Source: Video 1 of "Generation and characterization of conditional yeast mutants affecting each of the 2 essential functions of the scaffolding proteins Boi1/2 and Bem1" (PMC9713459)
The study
The authors work with budding yeast (Saccharomyces cerevisiae, haploid BY4741/2 background). They examine where Boi1, its close relative Boi2, and Bem1 are found in living cells, and make conditional mutants to explore what these proteins do. Earlier work suggested a role for Boi1/2 in cell polarity.

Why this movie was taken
It is part of the basic description of Boi1 in otherwise wildtype, untreated cells; a companion movie shows Boi2. Boi1 is tagged at its C-terminus, at its own gene, with the fluorescent protein mNeonGreen (Boi1-mNG), so the signal reports where Boi1 is. There is one panel and one channel, shown in inverted grey (darker means more signal). It is a single-plane spinning disk confocal timelapse, one frame every 160 ms with 50 ms exposure, 400 frames; the printed clock runs from 0 to about 63 s. Scale bar 2 µm. The file caption gives no details; the identification rests on file order and timing. The level of the plane within the cell is not stated.

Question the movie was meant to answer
Where is Boi1 signal in the cell, and how does it behave from second to second?

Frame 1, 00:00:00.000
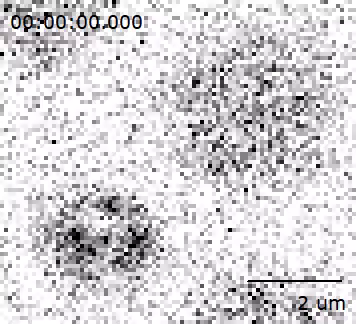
Boi1 is a scaffold protein of budding yeast. Its SH3 and SAM domains and proline-rich stretch bind partners, including the polarity scaffold Bem1 [PMC3681933], while its PH domain binds acidic membrane lipids and the active form of Cdc42 and is its main link to the bud cortex [PMC7409549]. In earlier work, Boi1 and its relative Boi2 gathered at growing buds and at the bud neck, where they help Cdc42 polarity and the docking of secretory vesicles by exocyst. Because mNeonGreen is fused to Boi1 at its own gene, the signal follows native amounts, which are low, so each short exposure catches few photons. The rapid sampling tests whether Boi1 stays put at membrane sites or is continually moving and exchanging.

At the start, two neighbouring cell profiles hold Boi1 differently. The larger, about 3.4 µm across, carries it thinly throughout, with no convincing concentration above the pixel noise. The smaller, just over 2 µm across, has Boi1 gathered into several dense patches, each roughly half a micron wide, around a paler interior. It is probably a bud, or a polarised part of the cortex seen face-on, with the patches on the plasma membrane; a section through cytoplasm around a vacuole could look similar. One frame cannot separate stable clusters from chance photon clumping, so persistence is the test.

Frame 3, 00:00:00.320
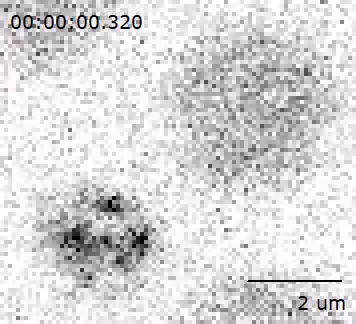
Boi1's patches in the smaller profile look sharper, but whether they are held there is not yet tested. The main patches, one at the top of the pale interior and one on each flank, lie where they did at the start, with a weaker bridge between the flanks. However, each image from here on blends about the last four exposures, so this one still contains the exposure seen at the start and repeats part of its photon pattern. Chance clumping should fade as exposures are added, and the patches gain contrast instead, which favours real clusters.

The expectation is clear. A protein free in yeast cytoplasm diffuses at 5–15 µm²/s [PMC7291136] and would cross half a micron in about 10 ms, so patches that outlive the blending must be confined. Binding to membrane lipids and Cdc42 could do that, as could cytoplasm shaped by a vacuole, and single molecules may still exchange within each patch.

In the larger cell, the dark grains do not persist and Boi1 looks more even, as expected for a dilute, mobile pool. That smoothing reflects less image noise, not dispersal of Boi1.

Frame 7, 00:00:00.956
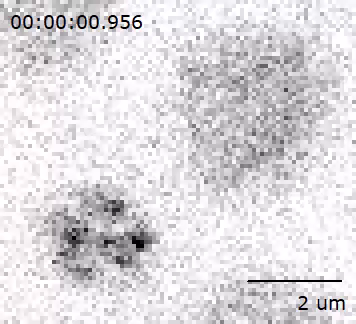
Boi1 stays in local clusters for almost a second, and this is the first fresh test, since the exposures blended here no longer include the opening ones. The top and two flank patches of the smaller profile keep their places to within about 0.1 µm, while the right one becomes more compact and the left one loosens. Two weaker accumulations along the lower side also persist, so Boi1 seems to occupy several separate sites rather than one continuous cap.

Being on the membrane would not by itself hold a patch this still. Integral proteins barely move in the yeast plasma membrane, but peripheral ones are faster: Cdc42, at about 0.036 µm²/s [PMC7291136], would spread almost 0.4 µm in a second. Boi1 here is therefore probably cross-linked or bound to something fixed, or lost and replaced in place. The shifts in strength barely exceed noise, so exchange is a guess. Cytoplasm between vacuole lobes remains possible, though such compact foci make it somewhat less likely.

In the larger cell, Boi1 remains diffuse with no lasting patch, so clustering is not general to every profile in this plane.

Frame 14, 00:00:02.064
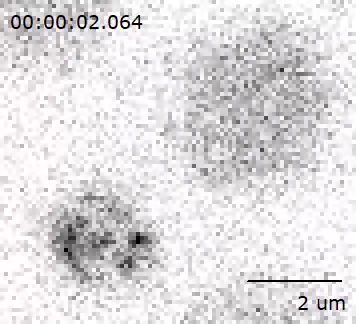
Individual Boi1 sites now gain and lose protein within one to two seconds, so the clusters are less fixed than they first appeared. The top patch, compact at first, fades steadily to a faint smear, losing about half its strength between 0.5 and 2.4 s. The left patch spreads and is then drawn out into a thin curved line about 1 µm long, running toward the lower side. The right patch persists, and the accumulation below it stays as a separate focus.

Because one site fades while another persists, uniform bleaching cannot explain the loss. Boi1 may have unbound into the cytosol, or the site may have left the focal plane. Sliding in the membrane could carry Boi1 about half a micron in this time if it moves like Cdc42, so it may help shape the line but would not remove the top patch without a trace beside it. The curved line could be Boi1 on a membrane fold or edge, but also cytoplasm squeezed between moving vacuole lobes, which this remodelling makes harder to dismiss.

The larger cell still holds Boi1 diffusely.

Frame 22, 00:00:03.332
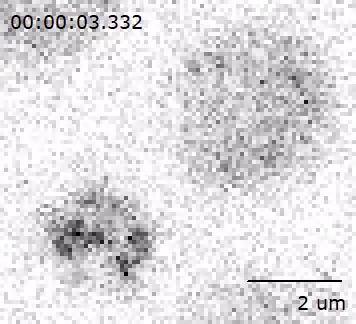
Boi1 is being redistributed among sites in the smaller profile within about a second, while the profile as a whole keeps most of its signal. The thin curved line toward the lower side breaks up and leaves only a faint smear. Meanwhile the left patch joins the central bridge in a band roughly 1 µm long. The right patch broadens into a short arc, and the focus below it sharpens. A stable membrane fold is now a less likely explanation for the line.

Loss at one site alongside strengthening at others could mean that Boi1 unbinds, diffuses through cytosol and rebinds elsewhere. The speed speaks against that as the whole story: after bleaching of a bud, Boi1-GFP at the cortex recovered with a half-time of roughly 10–16 s [PMC7409549], although recovery of a whole bud may lag behind exchange between nearby sites. Sliding, reshaping or tilting of the membrane that carries Boi1 is at least as likely. A pale pocket, briefly rimmed below, appears under the bridge and then seems to open downward; a moving vacuole lobe or other organelle could do this, as could a gap in a face-on membrane network.

The larger cell's slight unevenness forms no lasting Boi1 patch.

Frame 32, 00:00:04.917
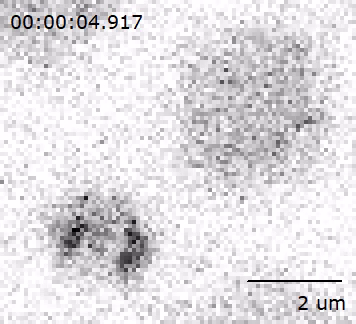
Boi1 in the smaller profile is now gathering along two opposite flanks, while the bridge between them empties. The bridge shortens toward the left patch within about 0.8 s and fades to a weak haze, leaving an oblique bar roughly 0.8 µm long. On the right, the arc and the focus below it, still separate at first, join into a crescent about 1 µm long that is densest at its lower end.

The right crescent follows the profile's edge, which favours Boi1 at the cortex there. The gap that closed is only a few tenths of a micron, so membrane diffusion at Cdc42's rate could just span it in 1.5 s, as could Boi1 arriving from the cytosol or movement of the membrane itself. The left bar lies inside a fainter margin, so it could be face-on cortex or crowded cytoplasm. The pale pocket below the bridge closes to faint grey, so a shifting vacuole or other organelle remains a serious alternative.

The larger cell keeps Boi1 mostly diffuse, but a faint spot begins to stand out at its upper right edge after 4.5 s.

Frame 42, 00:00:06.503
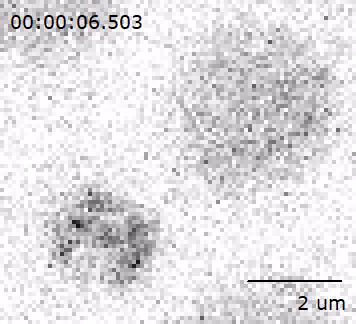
Boi1 is spreading out again from the two flanks into a looser network across the smaller profile, so the gathering there lasted only a second or two. On the right, the crescent loses its upper part within about half a second, leaving a compact lower focus for roughly half a second more. Boi1 then reappears above it and toward the middle, rebuilding part of the bridge. The left bar thins into an oblique streak about 1 µm long, then breaks into an upper and a lower focus. The top site, faint since about 2 s, gains a modest patch.

That recovery argues against bleaching as the cause of its earlier loss. Sites refilling near their former places would fit Boi1 rebinding at favoured membrane regions, but a membrane moving back into focus could look the same and would more easily explain the speed. The pale pockets shift as the strands around them rearrange, so vacuole-shaped cytoplasm remains plausible, and the crescent's short life makes it weaker evidence for stable cortical binding.

In the larger cell, Boi1 forms a distinct spot at the upper right edge. It peaks near 5.5 s and is fading by 6.5 s, so this cell too has a local, short-lived accumulation, perhaps at the cortex.

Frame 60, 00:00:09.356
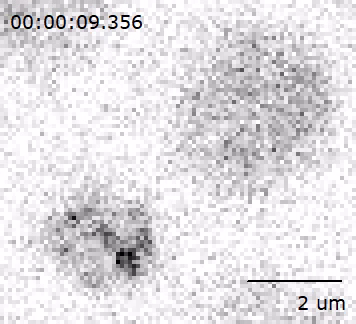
Boi1 in the smaller profile is now becoming concentrated at one site near the lower right flank. By about 7.5 s it fills a broad patch there, and over the next second the densest signal shifts to the patch's inner and lower edge, forming a hooked line. This becomes a thick oblique streak, roughly 1 µm long with a thin strand toward the left patch, then a compact focus about half a micron wide. The left and top sites weaken after about 8 s, leaving a small spot and haze.

This focus is far denser than the diffuse pool in the larger cell. Vacuole lobes can exclude cytosol but should not enrich a soluble protein within it, so binding or clustering now looks more likely than at 6.5 s. How Boi1 gathers is open: capture from the cytosol, merging of nearby patches sliding in the membrane, or movement of the membrane that carries it. The line lies inside the fainter margin, so face-on cortex and internal membrane both remain possible.

The larger cell's upper right spot has gone, which leaves its Boi1 diffuse again.

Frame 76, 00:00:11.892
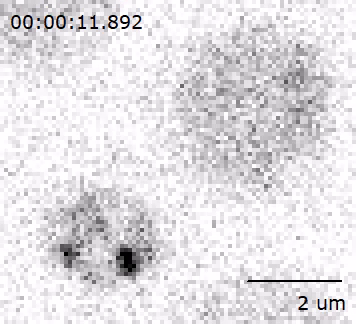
Boi1 is held at a lasting site near the lower right flank, although the amount or spread there still fluctuates. The focus loosens and pales by 9.8 s, condenses again by 10.6 s, and ends as a dense spot about half a micron long at nearly the same place. A retained anchor that regains Boi1 would explain this; so would a cluster drifting briefly out of focus, which would also look broader and paler.

A second site on the lower left flank builds from a small speck into a patch over about 2 s, while the upper left spot spreads and fades. In polarising yeast, Cdc42 clusters compete for polarity proteins from a shared pool [PMC4728132], but here two sites strengthen together, so one is not visibly draining the other. The strand to the main focus thins and breaks by 11.9 s, yet the focus remains, so it does not need that connection. The pale pocket between the sites may still be an organelle.

In the larger cell, Boi1 gathers again at the upper right edge: the spot seen near 5.5 s is back by about 10 s and strengthens, and a broader grainy patch shows inside it near 11.8 s. Return to one place makes a real site likely, much weaker than those in the smaller profile.

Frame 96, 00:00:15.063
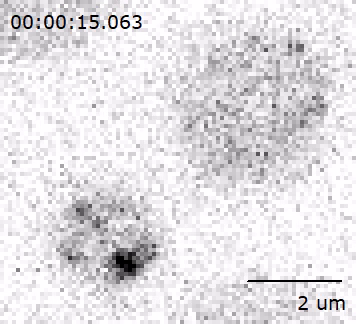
Boi1 is being kept at the lower right site, now for nearly six seconds, while its weaker sites turn over around it. The dense core stays within about 0.2 µm, but it changes outline from an upright oval to a hook, and by 15.1 s it has an arm reaching the profile's right margin, about 1 µm across in all. A retained anchor with Boi1 binding and leaving around it would fit, and the arm makes a link to the cortex somewhat more likely, though a moving internal membrane is still possible.

The lower left patch is strong at 12.4 s, smaller by 13.0 s and only haze by 13.5 s. The main core stays sharp, so the whole profile has not left focus; Boi1 probably unbound, or that membrane alone moved. With one site now lost as the other persists and widens, competition for Boi1 is less easily dismissed than at 11.9 s, but transfer is not shown. Upper left, a small spot becomes a faint band, then two weak spots.

The larger cell keeps its Boi1 spot at the upper right edge throughout, now lasting several seconds, and its right flank is slightly denser than the rest. It is therefore not wholly diffuse, though its spot is far weaker than the core.

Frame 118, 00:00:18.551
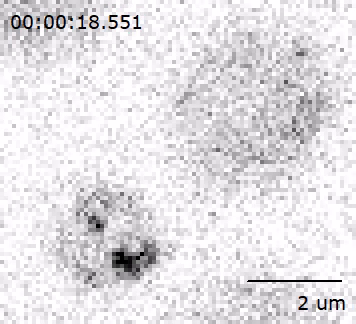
Boi1 remains anchored at the lower right site of the smaller profile, now for over nine seconds and at its strongest so far near 16.5 s, while its extension to the margin empties and refills. The arm fades to haze by 16.8 s, leaving a compact core, then returns thinly by 17.4 s and strongly by 18.6 s, making a notched band about 1 µm long. Return to the same path fits a lasting membrane region that Boi1 reoccupies. It happens within about two seconds, fast for exchange through the cytosol, so a membrane tilting in and out of focus is at least as good an explanation.

A second site, near the profile's middle on the upper left, holds its place throughout and sharpens into a spot about 0.3 µm wide. It strengthens while the main site stays dense, which argues against simple competition for Boi1 here, while the lower left haze fades.

In the larger cell, the spot near the upper right edge persists throughout, and the right flank becomes slightly denser after 17.4 s. The spot could be weak cortical binding; the flank could be that or cytoplasm beside an organelle.

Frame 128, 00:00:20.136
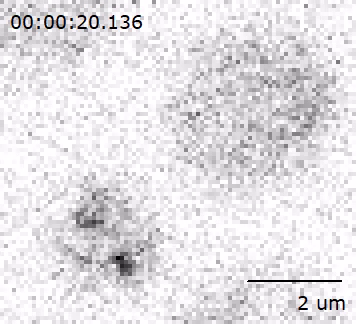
Boi1 is fading at the whole lower right site, and faster in the arm than in the core. From 18.4 to 20.3 s the arm loses about half its signal and the core between a quarter and a third, shrinking to an oblique focus roughly half a micron long; a paler gap opens between them by 19.0 s. The core keeps its place, now for almost eleven seconds. The larger cell scarcely dims in that time, so bleaching alone does not explain the loss.

Boi1 may be more loosely held in the arm than in the core. But both begin to fade together and the whole smaller profile dims by roughly a sixth, so the membrane there tilting or drifting out of the thin focal plane is a strong alternative.

The upper left site holds its place but spreads outward from a compact spot into a paler, hooked patch about 0.6 µm wide. It does not visibly gain what the main site loses, so direct transfer remains unsupported. Grey haze fills the pale middle from about 19.3 s, which could be released Boi1 or cytoplasm moving in as an organelle shifts.

The larger cell's right flank stays slightly denser, while its upper right spot weakens.

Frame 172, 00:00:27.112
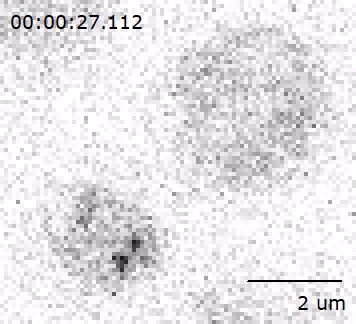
Boi1 is refilling the arm of the lower right site while the core keeps its place, now for almost 18 seconds though weaker than near 16.5 s. A spot returns on the arm by 21.2 s and joins the core in a U by 22.5 s. The arm then thins and broadens again, and by 27.1 s Boi1 has condensed into a second focus almost as dense as the core, about 0.5 µm away and somewhat inward of the earlier arm. The shifting position suits a membrane changing shape around a fixed core as well as it suits repeated refilling of one binding region.

The upper left site behaves more loosely: its hook disperses by 22.5 s, gathers into a dense spot by 24.7 s, then spreads and fades to a weak streak. It strengthens while the core is dense, so there is still no clear competition, although its final fading coincides with the new focus.

In the larger cell, Boi1 at the upper right edge spot strengthens sharply near 24 s, the clearest it has been, then fades. Boi1 signal falls across the left side while the right flank stays dense. Cytoplasm crowded beside a growing or shifting vacuole would explain that imbalance better than new binding.

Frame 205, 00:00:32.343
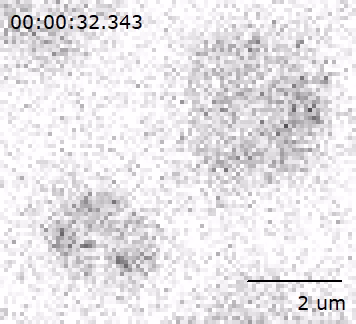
Boi1 signal is falling across the whole smaller profile, not only at the lower right site. The second focus holds position until 29.8 s, linked to the core at times around a pale gap, and is gone by 30.6 s. At 31.4 s Boi1 instead forms a V, with the core at its base, one strand toward the middle and a thin arm to the right margin. By 32.3 s only a weaker oblique streak and haze remain, though the core still marks the same place after about 23 s.

Between 29.7 and 32.3 s the profile as a whole loses about a third of its signal, while the larger cell loses about half that fraction. Uniform bleaching or a field-wide focus change would dim both alike. Simple release into cytosol in the plane would make the haze rise as foci fade, which it does not. The smaller profile, or the membrane carrying Boi1, has probably shifted out of the focal plane, although release with spread to other depths is possible.

Upper left, Boi1 gathers into dense specks by 29.8 s while the core is still visible, then spreads and pales. A left-flank patch fades and returns.

The larger cell's right flank is again denser by 31.4 s, while its upper right spot is mostly absent after a brief return near 29 s.

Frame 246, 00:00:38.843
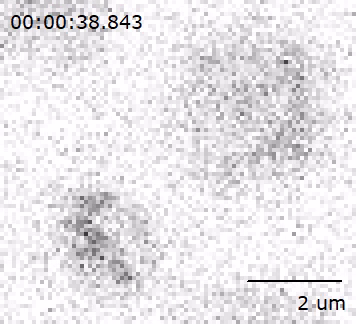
Boi1 signal returns at the lower right site and then spreads into a band across the smaller profile. By 33.5 s the core has sharpened from a weak streak into a compact focus, only about half as strong as at its height near 16.5 s. The whole profile brightens with it, by about a quarter between 32.3 and 34.8 s, while the larger cell stays level. That shared recovery favours the profile moving back into focus over rebinding at one site, and it shows the paling at 32.3 s was not lasting loss. The core then pales over several seconds, but still marks nearly the same area after some 30 s.

The upper left site builds alongside the core and by about 35.7 s is the stronger of the two. Two sites sharing a limited Boi1 pool would explain the later exchange of rank, but not their joint rise. From 37.7 s Boi1 extends down from this site, and by 38.8 s an uneven band almost 2 µm long reaches the core. It borders a pale pocket with a faint far rim, so an organelle, perhaps a vacuole, probably shapes part of the pattern.

In the larger cell, Boi1 reoccupies the upper right edge spot from about 33.7 to 37.5 s. The right flank is dense while the left side pales further.

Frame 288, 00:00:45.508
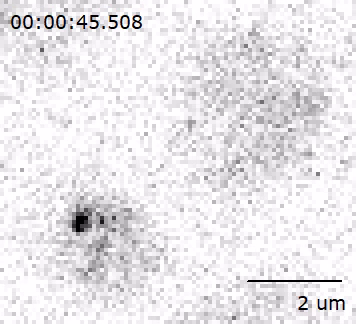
Boi1 settles its main concentration at the upper left site of the smaller profile, completing a shift that began when this site overtook the lower right core. The band breaks into separate foci by 40 s. One of these, between the two sites, briefly becomes the densest of all near 42.2 s, then stretches into a streak. The upper left patch then condenses to a short bar by 43.3 s and a focus about 0.4 µm wide by 44.4 s, denser still at 45.5 s and nearly as strong as the lower right core was at its height, despite bleaching since. Such enrichment is hard to explain by vacuole-shaped cytosol and points to local binding or clustering, although a membrane moving into focus could contribute.

The lower right core is only haze by 43.3 s, so the anchor lasted tens of seconds but was not permanent. One site dominating as others fade fits competition for a limited Boi1 pool better than before. Yet the intermediate focus peaks beside a strong upper left site, its streak persists past 44.4 s, and direct transfer is not shown.

In the larger cell, the upper right spot shows briefly at 42.2 s, and Boi1 thins markedly over the lower left while the right stays denser, as if a vacuole filled that side of the plane.

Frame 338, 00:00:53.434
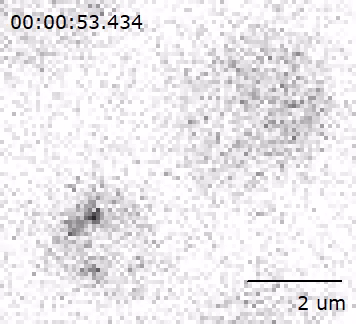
Boi1 is dispersing from the dominant upper left site of the smaller profile, after about five seconds at high density. The focus keeps most of its strength until about 48.4 s, then loses roughly a quarter by 49.6 s as Boi1 spreads into an oblique streak, which ends as a bar almost 1 µm long, densest at its inner end. No other site gains comparable Boi1, which weakens the single-winner competition favoured at 45.5 s. Release into the cytosol is possible, though a membrane tilting out of focus would also pale and stretch the focus.

From about 49.5 to 52.5 s Boi1 outlines a broken ring around a pale interior, about 1.4 µm across at its crest and nearly 2 µm at its outer edge, with the streak as its strongest arc. The right arc fades only after that, while a small lower patch re-forms by 53.4 s. The ring could be patchy cortex in section. But its crest lies some 0.3–0.4 µm inside the profile's outer limit, so cytoplasm or membrane around a vacuole is a serious alternative.

In the larger cell, Boi1 concentrates along the right margin from about 46 to 49 s opposite a nearly empty left side. A vacuole pressing cytoplasm to the right would produce this without cortical binding, although the upper right spot at 46–47 s is more local.

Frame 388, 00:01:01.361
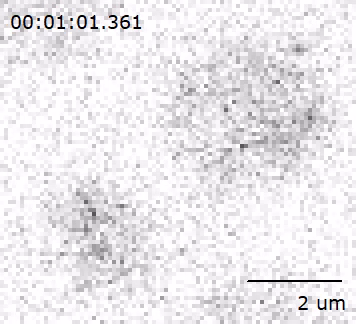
Boi1 continues to disperse from the upper left site of the smaller profile, but unevenly. The bar splits into two foci by 54.7 s; the outer one pales and is lost into haze by 57.4 s, while the inner one stays within about 0.2 µm, loosening and tightening several times, as at 58.7 s. By 61.4 s only a weak streak about half a micron long remains, with a loose patch some 0.8 µm below it. Loss of one focus before the other points to separate binding sites losing Boi1 at different times, though membrane moving through focus could look similar.

In the larger cell, Boi1 gathers along the lower right flank at 56.1 s, narrows to a streak reaching that margin by 58.7 s and still marks it at 61.4 s. All this time the left side stays pale apart from a small speck at its edge near 56 s. A one-sided pattern beside a broad empty area is what cytoplasm pushed aside by a vacuole should look like, so the flank is weak evidence for binding. The upper right spot is different: it is absent from about 48 s, then returns at the same place by 60.3 s. It is the best candidate for a recurring cortical site in this cell.

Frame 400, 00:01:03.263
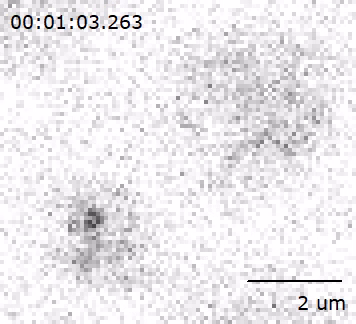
Boi1 is gathering again at the upper left site of the smaller profile, so the weak streak at 61.4 s was a brief dip, not loss of the site. The streak becomes a loose patch by 61.7 s and a dense bent bar about half a micron long by 62.0 s. It then broadens and by 63.3 s tightens into a focus about 0.4 µm wide, within about 0.2 µm of the streak. The focus regains over half as much again as at the dip, which bleaching cannot do, yet stays well below its strength at 45.5 s. Boi1 rebinding at a retained site is possible, but the whole profile brightens too, so membrane returning to focus is at least as likely. The patch below fades by 62.0 s, but Boi1 later re-forms a strand and lower left patch there while the focus strengthens, again arguing against simple competition.

In the larger cell, the upper right spot blurs away and the lower right flank stays only weakly enriched beside the pale left side.

Over the minute, Boi1 occupies a few recurring sites. Single foci fade or reshape in one to two seconds, but much of the overall pattern lasts for several seconds; whether those sites are cortical remains unproven.

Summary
Boi1 is a polarity scaffold that can bind acidic lipids, active Cdc42 and Bem1, so it can move between a cytosolic pool and membrane sites. Here the smaller profile, probably a bud or polarised cortex seen face-on, concentrates Boi1 into a few patches about 0.3–1 µm across, while the larger cell holds it mostly thinly. At 0 s the patches surround a paler interior; by 4.9 s Boi1 lines two opposite flanks. A dense lower right site forms by about 9 s, is strongest near 16.5 s, and marks nearly the same place until about 42 s while arms around it come and go. The upper left site overtakes it near 36 s. At 38.8 s Boi1 lies in a band almost 2 µm long. The upper left site peaks around 45 s, disperses unevenly and regathers by 63.3 s. Both profiles lose half or more of their signal over the minute, largely as bleaching would do, but the smaller one also dims and recovers on its own around 32 s, so it probably moves in and out of focus.

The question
The movie answers this partly. Boi1 clusters at a few recurring sites. Each image blends about four exposures, so nothing faster than roughly 0.6 s can be resolved. Above that, single foci fade or reshape in one to two seconds, but the pattern as a whole changes more slowly: it still has about half its similarity after 13 s, and one site lasts over 30 s. The frames at 15.1 and 45.5 s show strong local enrichment, 38.8 s the band, and 63.3 s recovery at the upper left site. The location is less clear. The 4.9 s crescent follows the profile's edge, as cortical Boi1 would, but later foci and the ring near 50 s lie inside it, and no membrane marker or plane depth separates face-on cortex from internal membrane. The cause is also open. In bleached buds, cortical Boi1-GFP recovered with a half-time of roughly 10–16 s [PMC7409549]. That suits the slow shifts, but makes membrane movement or focus a better explanation for the quickest changes.

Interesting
First, the dominant site shifts about 1.3 µm, from lower right (15.1 s) to upper left (about 45 s), with an intermediate focus briefly densest at 42.2 s. Cdc42 clusters are known to compete for shared polarity proteins [PMC4728132], but here sites sometimes rise together. I am confident of the shift, much less of competition. Imaging Boi1 with an active-Cdc42 reporter in fast z-stacks, and bleaching one site, would test it.

Second, the core keeps its place within about 0.2 µm for over 30 s while its arms change. A protein as mobile in the membrane as Cdc42 [PMC7291136] would spread from such a patch within a second or so, so the core probably sits on a fixed anchor or is continually replenished. I am moderately sure of this, unsure of the anchor. Mutating the PH domain or the Bem1-binding region and comparing cluster lifetimes would help, as would markers for plasma membrane, cortical ER and vacuole.

Third, the larger cell shows two separate things. A small spot at its upper right edge recurs at one place (5.5 s, about 10–27 s, 34–38 s, 42 s, 61 s), which could be a weak cortical site. Its right flank looks dense mainly because the left side pales from about 20 s and is nearly empty by 50 s, probably a vacuole in the plane. My confidence is moderate for the spot as a real site and low for its identity. A soluble fluorescent protein and a septin marker would show whether Boi1 is truly enriched and whether a bud follows.

